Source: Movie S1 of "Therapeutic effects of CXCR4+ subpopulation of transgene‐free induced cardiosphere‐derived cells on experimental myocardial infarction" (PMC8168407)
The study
The authors reprogram mouse ear fibroblasts with Oct4, Sox2 and Klf4 into induced cardiospheres (iCS), sphere-forming cells meant to resemble cardiac progenitors. They compare delivery methods that avoid genome integration, and test the cells in culture and in mice with myocardial infarction.

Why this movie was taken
It is part of the culture test of iCS made with synthetic self-replicative RNA. The iCS were plated on Matrigel and kept in cardiac differentiation medium for 15 days. No stain or fluorescent marker is mentioned for the movie, so it is probably plain transmitted light (unsure). Frame interval, playback speed, magnification and scale are not given. The clip was made with consumer editing software: it opens on a blurred coloured background and closes on a title card with the software logo; neither is data. Many frames are repeats.

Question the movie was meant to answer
After the differentiation protocol, do the cells show any movement, and if so, where and with what pattern over time?

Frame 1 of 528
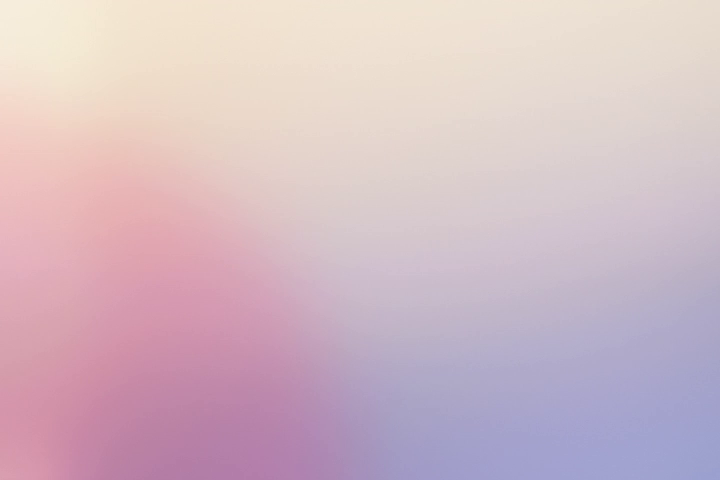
The system is a culture of mouse ear fibroblasts reprogrammed with Oct4, Sox2 and Klf4, here delivered as self-replicative RNA that does not integrate into the genome. The resulting sphere-forming cells, meant to resemble cardiac progenitors, were plated on Matrigel, a laminin-rich matrix they can grip through integrins, and kept in cardiac differentiation medium for 15 days.

The movie asks whether any of these cells move, and how. In immature cardiomyocytes from other sources, spontaneous depolarization lets calcium into the cytoplasm, and the calcium switches on actin–myosin sliding in sarcomeres; its removal lets the cell relax. Gap junctions pass the excitation on, so coupled neighbours twitch together. Beating should therefore appear as repeated shortening and recoil at a fixed place, tugging on attached neighbours. Crawling cells would instead change position gradually, and stage or medium drift would carry the whole field or loose material along. Even true beating would show contractile function, without proving a mature cardiomyocyte identity.

The state of the cells is still unknown: this opening frame is an editing background with no culture in it, so it gives no evidence of attachment, shape or contraction. With no frame interval given, any later rhythm cannot be converted to a beat rate.

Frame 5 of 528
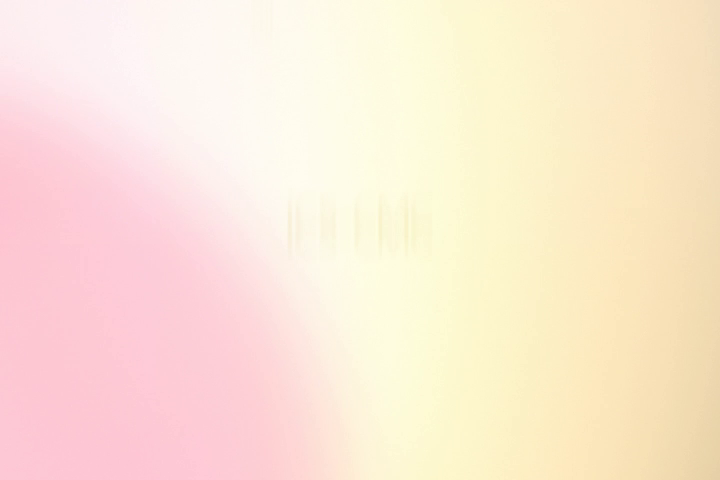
The culture has still not come into view, so the iCS-derived cells cannot yet be said to be resting, crawling or contracting. The shifting glow and the faint streaks beginning to appear belong to the editing software's animated opening, probably a title forming. They are not calcium waves, cell outlines or a contraction spreading through a sheet.

The first real culture frames will need to show whether the cells lie flat and joined on the Matrigel or remain as rounded spheres. That arrangement matters because a twitch in an attached, connected cell pulls on its neighbours, whereas a loose sphere can rock passively in the medium and look active without generating any force.

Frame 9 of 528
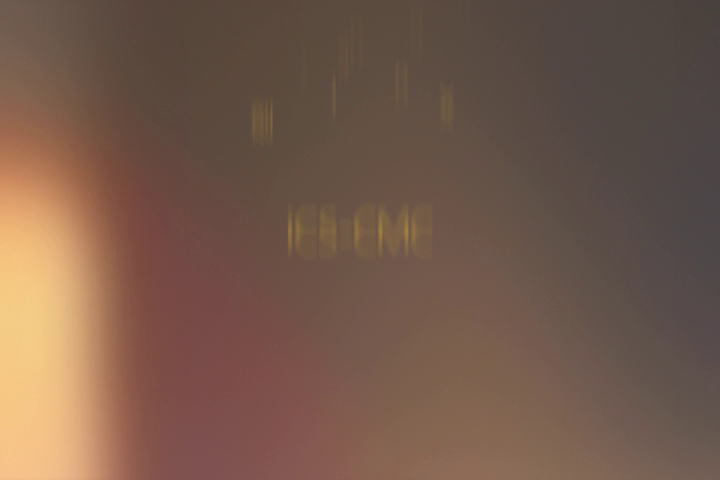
The iCS-derived cells are still out of view, so nothing can yet be said about their contraction. The streaks have resolved into the lettering "iCS-CMC", which confirms the earlier guess that they were a forming title; the darkening around it is part of the same animation, not a change in the culture.

"CMC" probably stands for cardiomyocyte-like cells, the authors' name for what the iCS became in cardiac medium. The label is a claim for the culture frames to test. Any fibroblasts that escaped reprogramming could also pull on the Matrigel, because non-muscle myosin II tensions their stress fibres. In fibroblasts studied elsewhere, that pull is typically sustained and changes over minutes, whereas cardiac-type sarcomeres shorten and relax within about a second. Fast, repeated recoil would therefore favour a muscle-like mechanism, although without a known frame interval only its regularity, not its true speed, could be judged.

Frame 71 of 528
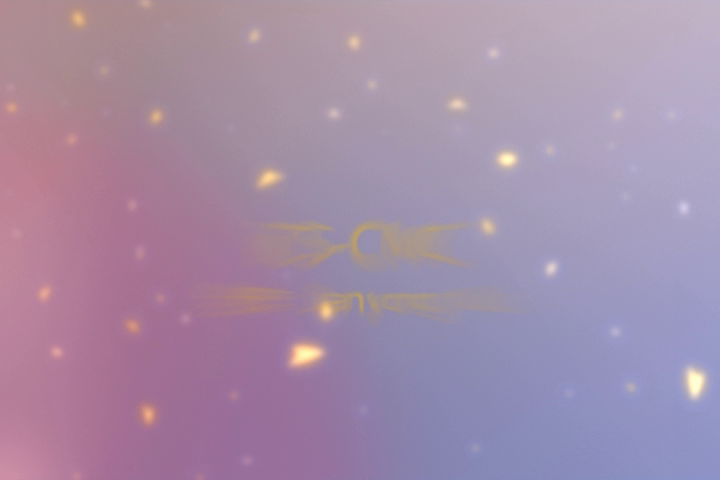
The iCS-derived cells have still not appeared, so nothing in this stretch bears on whether they contract. The title card, now dissolving, carries only the "iCS-CMC" label and a creator credit. The drifting bright specks are decoration from the editing software and should not be read as floating cells, shed debris or calcium sparks.

When the culture does appear, movement may well be patchy. In other directed cardiac differentiations, only some cells assemble working sarcomeres, so beating foci often sit among quiet, non-muscle cells. Those quiet cells would be a useful internal control: if one group shortens and recoils while cells farther away stay still, the force is probably generated locally, whereas a shift shared by the whole field would point to the stage or dish moving.

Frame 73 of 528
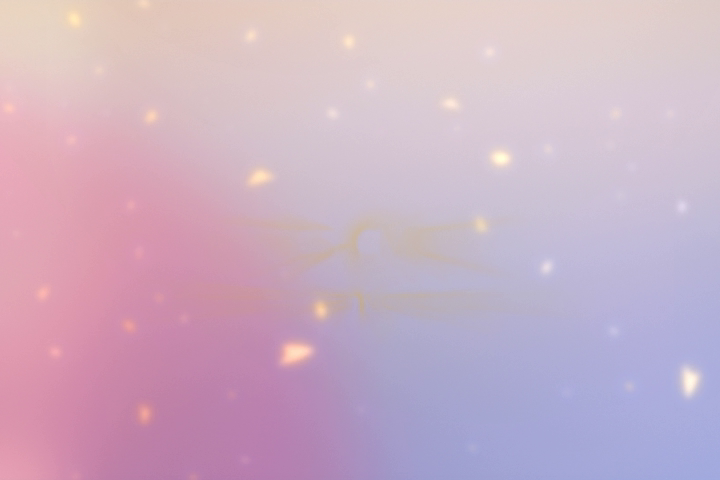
The iCS-derived cells remain out of view, so this interval neither supports nor weakens the case for contraction. The field brightens as the last of the lettering fades, but this is the title animation ending, not a change in the culture.

One limit will apply when the cells do appear. No calcium indicator or voltage dye is mentioned, so the electrical and calcium steps that would trigger a twitch will probably be invisible, and only their mechanical result, cell edges pulling in and springing back, could be followed. A cell that fires but has too few organised sarcomeres to shorten would look quiet. Stillness would therefore show a lack of visible shortening, not a lack of excitability, and brightness changes alone should not be read as calcium signals.

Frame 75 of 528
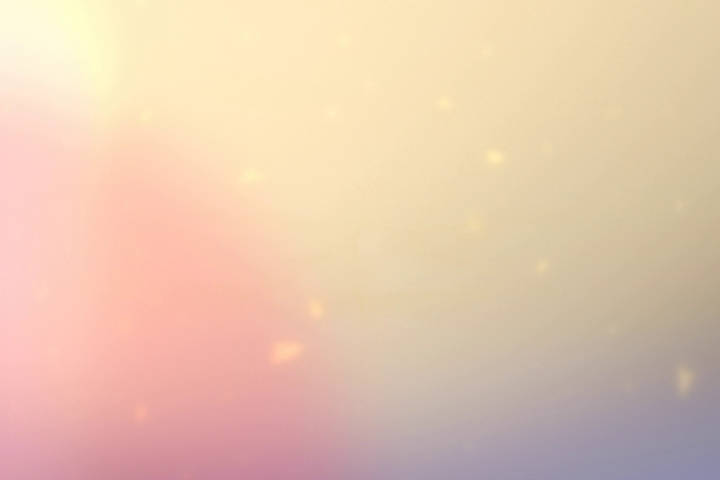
The iCS-derived cells are still not visible, so their contractile state remains unknown. A warm wash spreads over the title background within two frames while the specks and the last traces of lettering fade in place. This is probably an editing transition, perhaps leading into the footage, and no cell edge or sphere can be made out through it. The rapid, field-wide brightening should not be read as excitation spreading through a cell sheet.

The delivery method adds a question that the coming frames can only partly address. In other systems, prolonged expression of pluripotency factors tends to hold back differentiation, and self-replicative RNA can keep making its proteins until the cell's innate antiviral response or dilution removes it. Organised beating would suggest that any remaining factor expression did not block a contractile programme, but the movie cannot show whether the RNA is gone.

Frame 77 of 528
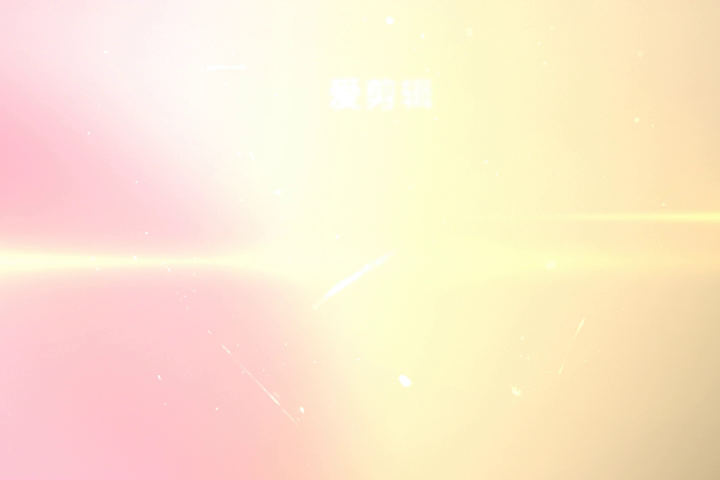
The iCS-derived cells still cannot be made out with confidence, so their contractile state stays unknown. An editing-software watermark and sharp, pale streaks have appeared through the glare, which strengthens the earlier guess that this is a transition and suggests the culture clip may be starting underneath.

Most streaks and flecks appear, vanish or change between neighbouring frames. Attached cells could not disappear and re-form that way, so these are probably scratch-and-dust decoration rather than processes being extended or edges twitching. One long, straight line and part of a thin, angled one stay nearly in place. They could be refractile edges of elongated cells showing through, since spread fibroblasts often have such thin, bright borders in transmitted light, but they could equally belong to the overlay. If they are cell borders, they should persist once the glare clears and connect to recognisable cell bodies.

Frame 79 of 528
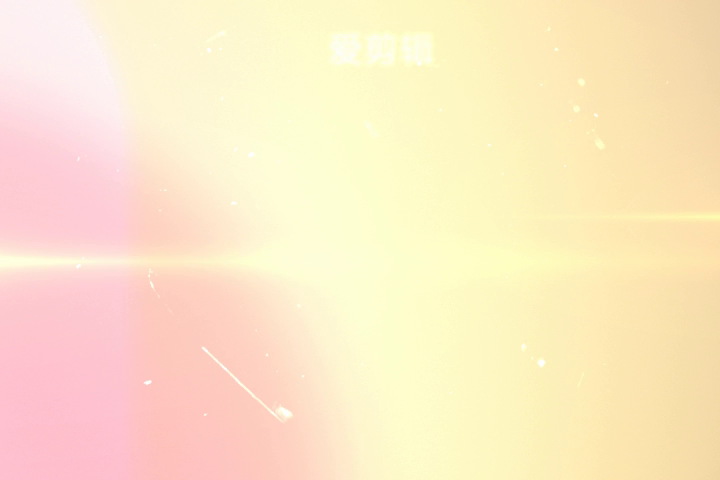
The iCS-derived cells are still not recognisable, so this interval gives no evidence of contraction or crawling. The earlier suggestion that the persistent lines might be borders of elongated cells now looks unlikely. The angled line shifts slightly from frame to frame, then brightens and gains a blob at one end, with no cell body attached. The long horizontal streaks hold their place as diffuse bands of glare, so they are probably lens-flare decoration.

A broad, soft-edged boundary also appears abruptly across one side of the field. It is probably part of the light effect: an advancing cell sheet would carry visible cells at its margin, pushing out lamellipodia and gripping the Matrigel. A contracting cell, likewise, would keep its identity while its edges and attached neighbours moved together, and no structure here shows that continuity.

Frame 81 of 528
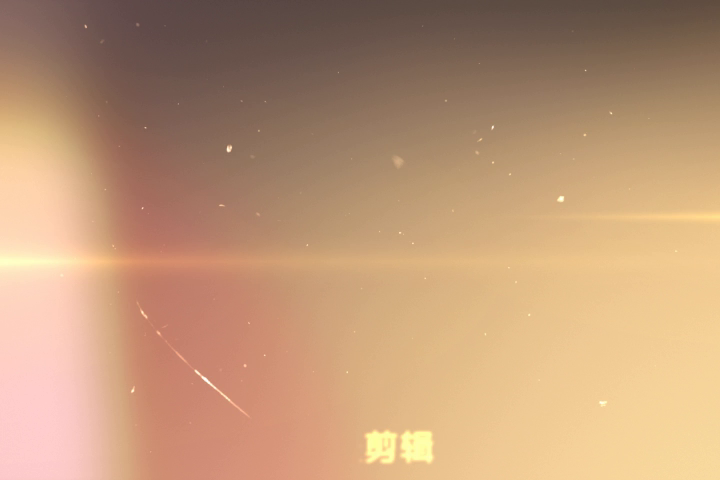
The iCS-derived cells are still hidden, so whether they contract, crawl or lie still remains unknown. The angled line and its blob looked unlike a cell border before, and now that reading is firmer: within two frames the line flares and breaks into pieces while the blob spreads, then the blob is gone and a thin curved scratch remains. An attached cell that shortened would keep its body and its grip on the Matrigel. The field also dims from one side as the soft boundary shifts, and the watermark jumps, all consistent with the editing transition. The dimming is not cells detaching or a sheet retracting.

In cardiomyocytes studied elsewhere, compressed titin and stretched surroundings help push the cell back to its resting length once calcium falls. Return to the same resting outline will therefore be as informative as the inward pull.

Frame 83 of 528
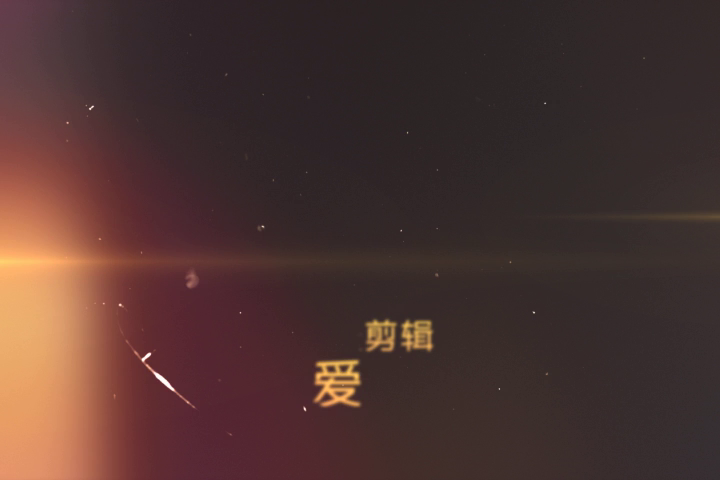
The iCS-derived cells are still not in view, so their contractile state remains unknown. The glare has now largely cleared, and the dark field beneath it holds no cells, spheres or Matrigel-attached sheet. This weakens my earlier suggestion that the culture clip was starting underneath: the characters gathering in the field are the editing software's logo, so this is probably still its own animation.

The curved scratch could now mislead, because its middle thickens into a spindle and gains a short side spur, loosely like a bipolar fibroblast with a process. It shows no nucleus or stable cell body, and it shifts sideways as a whole while the specks around it are replaced from frame to frame. A crawling fibroblast would extend its front, grip the matrix and then release its rear, and a beating cell would shorten and return to the same anchored outline. Neither sequence occurs here.

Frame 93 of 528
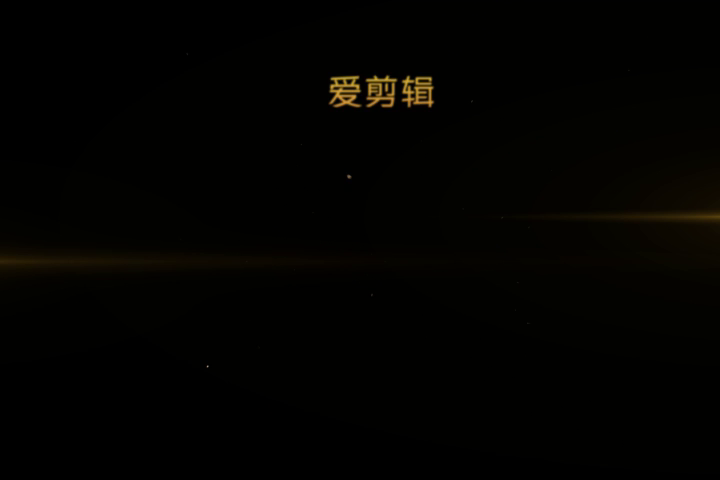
The iCS-derived cells are still not in view, so whether they contract remains unknown. The spindle-shaped scratch that loosely resembled a bipolar fibroblast breaks into a few dots and is gone within a few frames, which settles it as overlay. A detaching fibroblast would round up and leave a cell body behind. The software's logo shifts through the field as the glow fades to near black. That fade is not loss of cells: a transmitted-light culture would normally keep a lit background even where no cells lie.

When footage does appear, its rhythm will need care. In immature cardiomyocytes studied elsewhere, pacemaker currents and cyclic calcium release from the sarcoplasmic reticulum drive self-timed beats, whose intervals usually vary slightly. Because many frames here are repeats, a looped clip could make a few twitches look perfectly regular, whereas small differences between successive beats would better support genuine, ongoing automaticity.

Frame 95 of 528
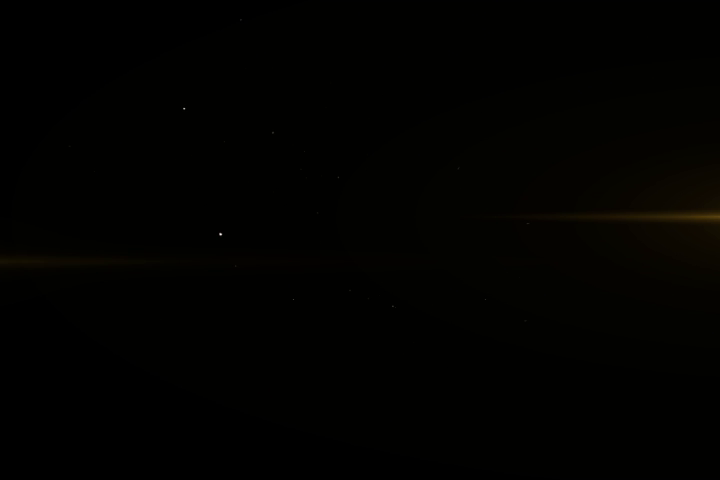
The iCS-derived cells are still out of view, so their contractile state remains unknown. The software's logo leaves the field and the glow fades further, while a short, bright spindle appears for a single frame among specks that are replaced each time. An attached cell could neither arrive nor vanish that way, so the spindle is another overlay mark.

One more alternative should be kept in mind for the culture footage. The mouse ear contains some skeletal muscle, so an ear-derived culture could carry a few myogenic cells. Elsewhere, such cells fuse into long, multinucleated myotubes that can twitch spontaneously, also through calcium-triggered sarcomere shortening. Myotubes lack the gap-junction coupling of cardiac cells, so they often twitch independently and irregularly. Separate neighbouring cells shortening together would therefore fit a cardiac-type network better than one long fibre jerking alone, though neither pattern would settle identity.

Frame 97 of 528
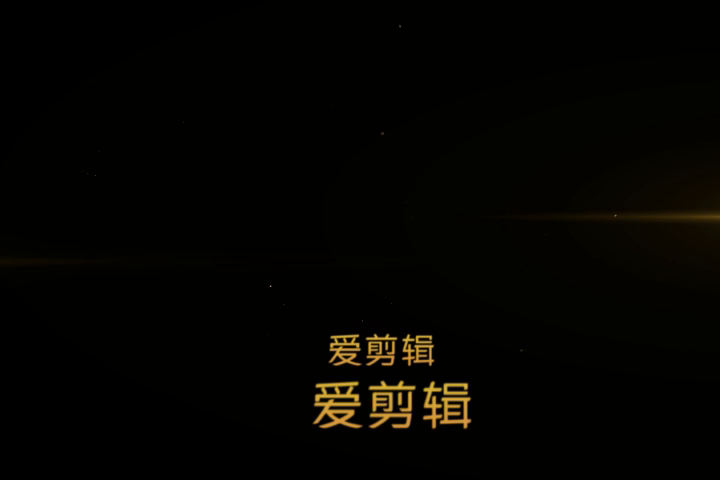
The iCS-derived cells are still not in view, so this interval says nothing about whether they contract. The only real change is the editing software's logo coming back in from the edge of the field, so the earlier note that it had left marked a step in the animation, not its end. The bright specks are again replaced from frame to frame, unlike attached cells, which would persist.

When the culture appears, movement alone will not show which cell is generating force. A non-muscle cell joined to a beating neighbour through cadherin junctions or shared matrix can be dragged passively. The active cell should shorten along its own axis, while a passive neighbour is pulled toward it or stretched, usually less with distance. Comparing opposite edges of the same cell would therefore help separate a contracting source from tissue that is merely being tugged.

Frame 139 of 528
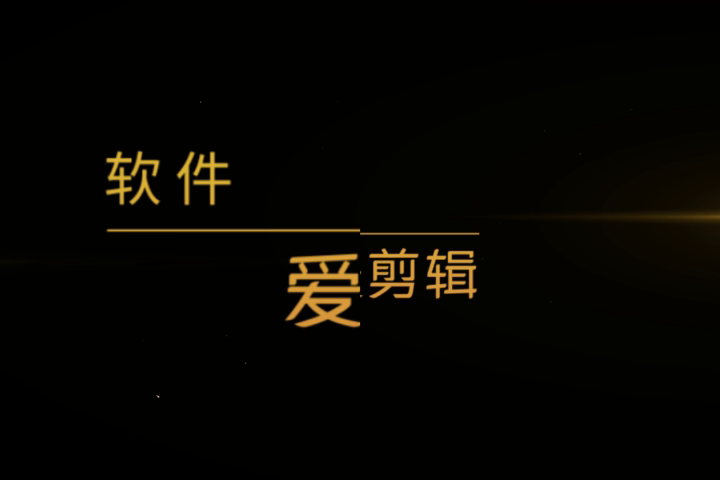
The iCS-derived cells are still not in view, so whether they contract remains unknown. The software's logo assembles, holds, then breaks into two halves of different size, all within its own animation. An angled streak with a blob at one end, like the one seen earlier, shows up among the specks and is soon gone. Its return suggests that the scratch overlay is being reused, which further weakens any reading of it as a cell process.

The shape of the culture will affect how a beat looks. If the iCS flatten on the Matrigel, shortening should mainly draw cell edges sideways. If they stay as thick clusters, contraction could also lift or compress cells through the focal plane, so in transmitted light a beating cluster might flicker in brightness and sharpness with little sideways shift. Such flicker would count as movement only if it recurred at the same place while neighbouring areas stayed steady.

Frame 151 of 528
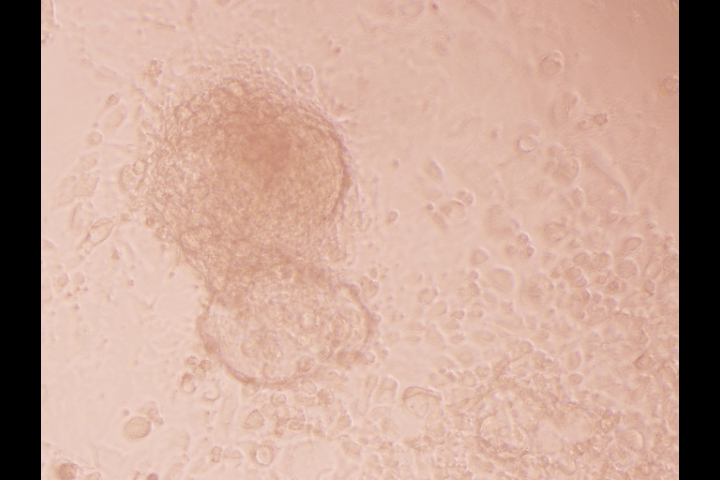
The iCS-derived culture is finally in view, and it is mixed: most cells in the main structure remain packed in a dense, multilayered cluster, while flatter and rounded cells lie scattered around it. The cluster is dark at its core because light crosses many cell layers. Its ragged fringe of cells suggests that it grips the Matrigel and that cells have spread out from it, though that outgrowth was not filmed.

Joined to the cluster is a paler lobe with a thin, smooth rim. It may be a fluid-filled cyst, as embryoid bodies often form when an epithelial layer pumps ions and water inward, but a thinner cell mass is also possible. The rounded cells could be loosely attached, dividing or dying.

A single culture frame cannot show contraction. If the cluster beats, the thin rim of the lobe should make a sensitive marker, moving either actively or because its neighbour tugs it, with the scattered cells as a reference.

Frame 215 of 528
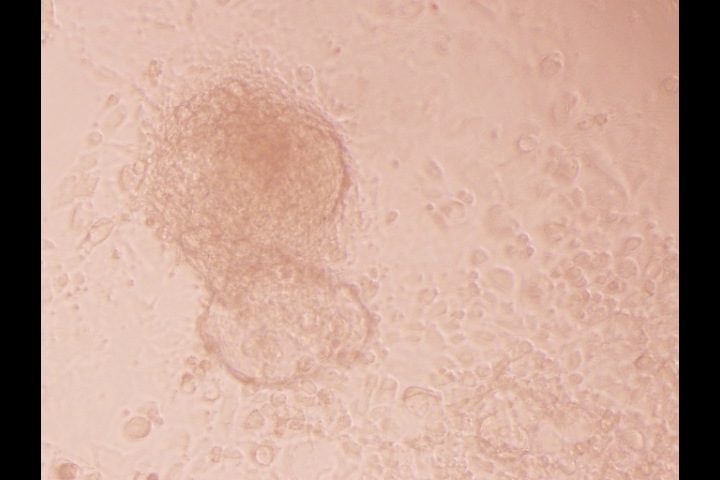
The dense cluster contracts once as a unit and relaxes, the first beat-like event in the culture. A little over a third of the way through, its outgrowth side, top and neck draw toward a point in its interior. The joined lobe is carried toward the cluster almost as a whole, so it is probably towed rather than shortening itself. The inward pull takes about three frames, the release roughly three times as long, and the cells then settle back to the same outline.

Movement fades with distance: the spindle-shaped cells touching the fringe are dragged a little, while flat and rounded cells farther off hold still. Stage or medium drift would not converge on the cluster, and a focus change would blur those neighbours too. Only the cluster and lobe soften, because they move.

Many cells shortening nearly together and then recoiling fits excitation passed between joined, sarcomere-bearing cells, with calcium removal setting the slower release. That mechanism is inferred, and one event gives no rhythm. The dark core keeps no lasting change, and no cell visibly divides or crawls.

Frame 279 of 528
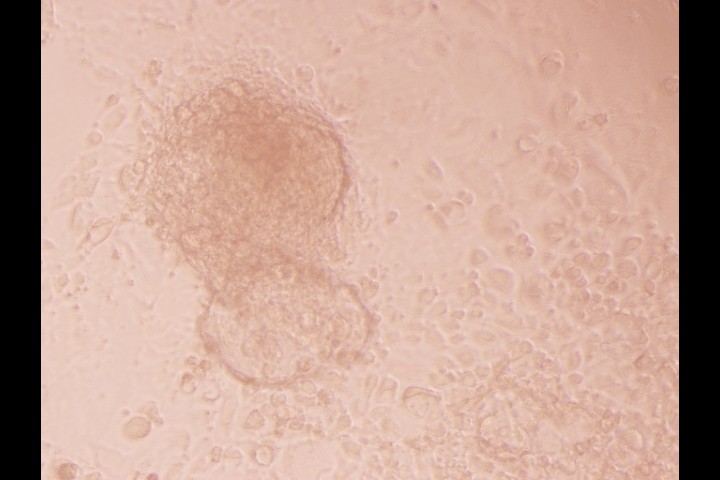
The dense cluster contracts again, and this beat repeats the first closely: about a third of the way through the interval its cells draw inward over a few frames, release more slowly and return to the same outline. The outgrowth side and the neck move most, while the opposite rim moves inward less. The whole paler lobe follows toward the cluster with little change in its own size, as expected if it is being towed.

Scattered cells on the surrounding Matrigel stay put apart from those beside the fringe, and they stay sharp while the cluster softens. Local motion, not focus or stage drift, therefore explains the softening.

About 60 frames separate the starts of the two contractions, and the cluster is quiet for most of that time. Return to the same start and the same direction of pull fit a fixed group of coupled cells fired repeatedly, perhaps by a pacemaker-like cell. Sustained fibroblast tension or crawling would not reset this way. Sarcomeres, calcium and junctions are not visible, and two events do not yet establish regularity.

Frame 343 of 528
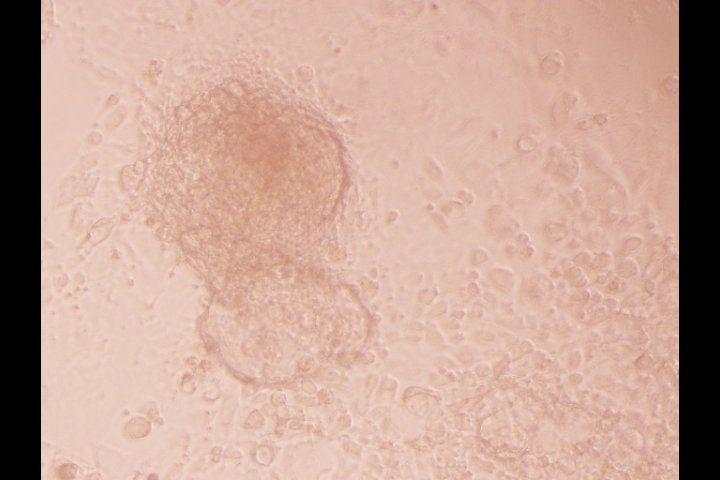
The dense cluster contracts a third time, a little under two-thirds of the way through, and the pull is as clear as before. The outgrowth side and the neck move inward by a similar amount, the paler lobe is carried along, and everything returns to the resting outline. Scattered cells farther away again hold their positions.

The pause before this beat, about 82 frames from start to start, is longer than the roughly 60 frames before the previous one, yet its size is nearly unchanged. A fixed contractile machinery triggered at uneven intervals fits that combination. In cardiomyocytes derived from human stem cells, intervals between spontaneous beats normally vary (PMC6773847). The successive beats are also not the same images replayed, so they are separate contractions rather than a loop.

The motion has a repeatable order: the neck, lobe and outer rim reach their inward limit first, while the cluster's centre goes on sliding toward the far rim as the lobe already relaxes. That could reflect excitation arriving at different times, or soft and stiff parts responding differently to one pull. No crawling or net spreading accompanies the beats.

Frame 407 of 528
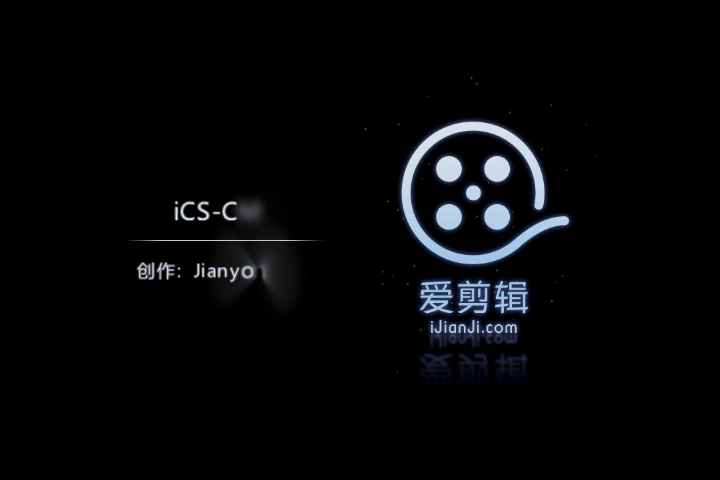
The dense cluster contracts a fourth time about halfway through the interval, while the picture is already fading under the returning title. Its neck and outgrowth side draw inward and the paler lobe is carried toward the cluster, by the same amount as in the earlier beats. The lobe then eases back while it can still be followed. The title lettering covers part of the cluster, so the end of its own relaxation cannot be followed everywhere. The darkening itself is editing, not cells detaching or dying.

This beat starts about 58 frames after the third, so the gaps between the four contractions run about 60, 82 and 58 frames. The cluster therefore contracts repeatedly at one place with somewhat uneven timing, and it rests longer than it moves.

That pattern favours self-timed activity in a coupled group over a single disturbance of the dish. Dense packing probably helps by giving the cells many junctions for force, and perhaps excitation, to pass through. A true rate needs the frame interval, and cardiac identity still needs sarcomeric troponin staining and calcium imaging.

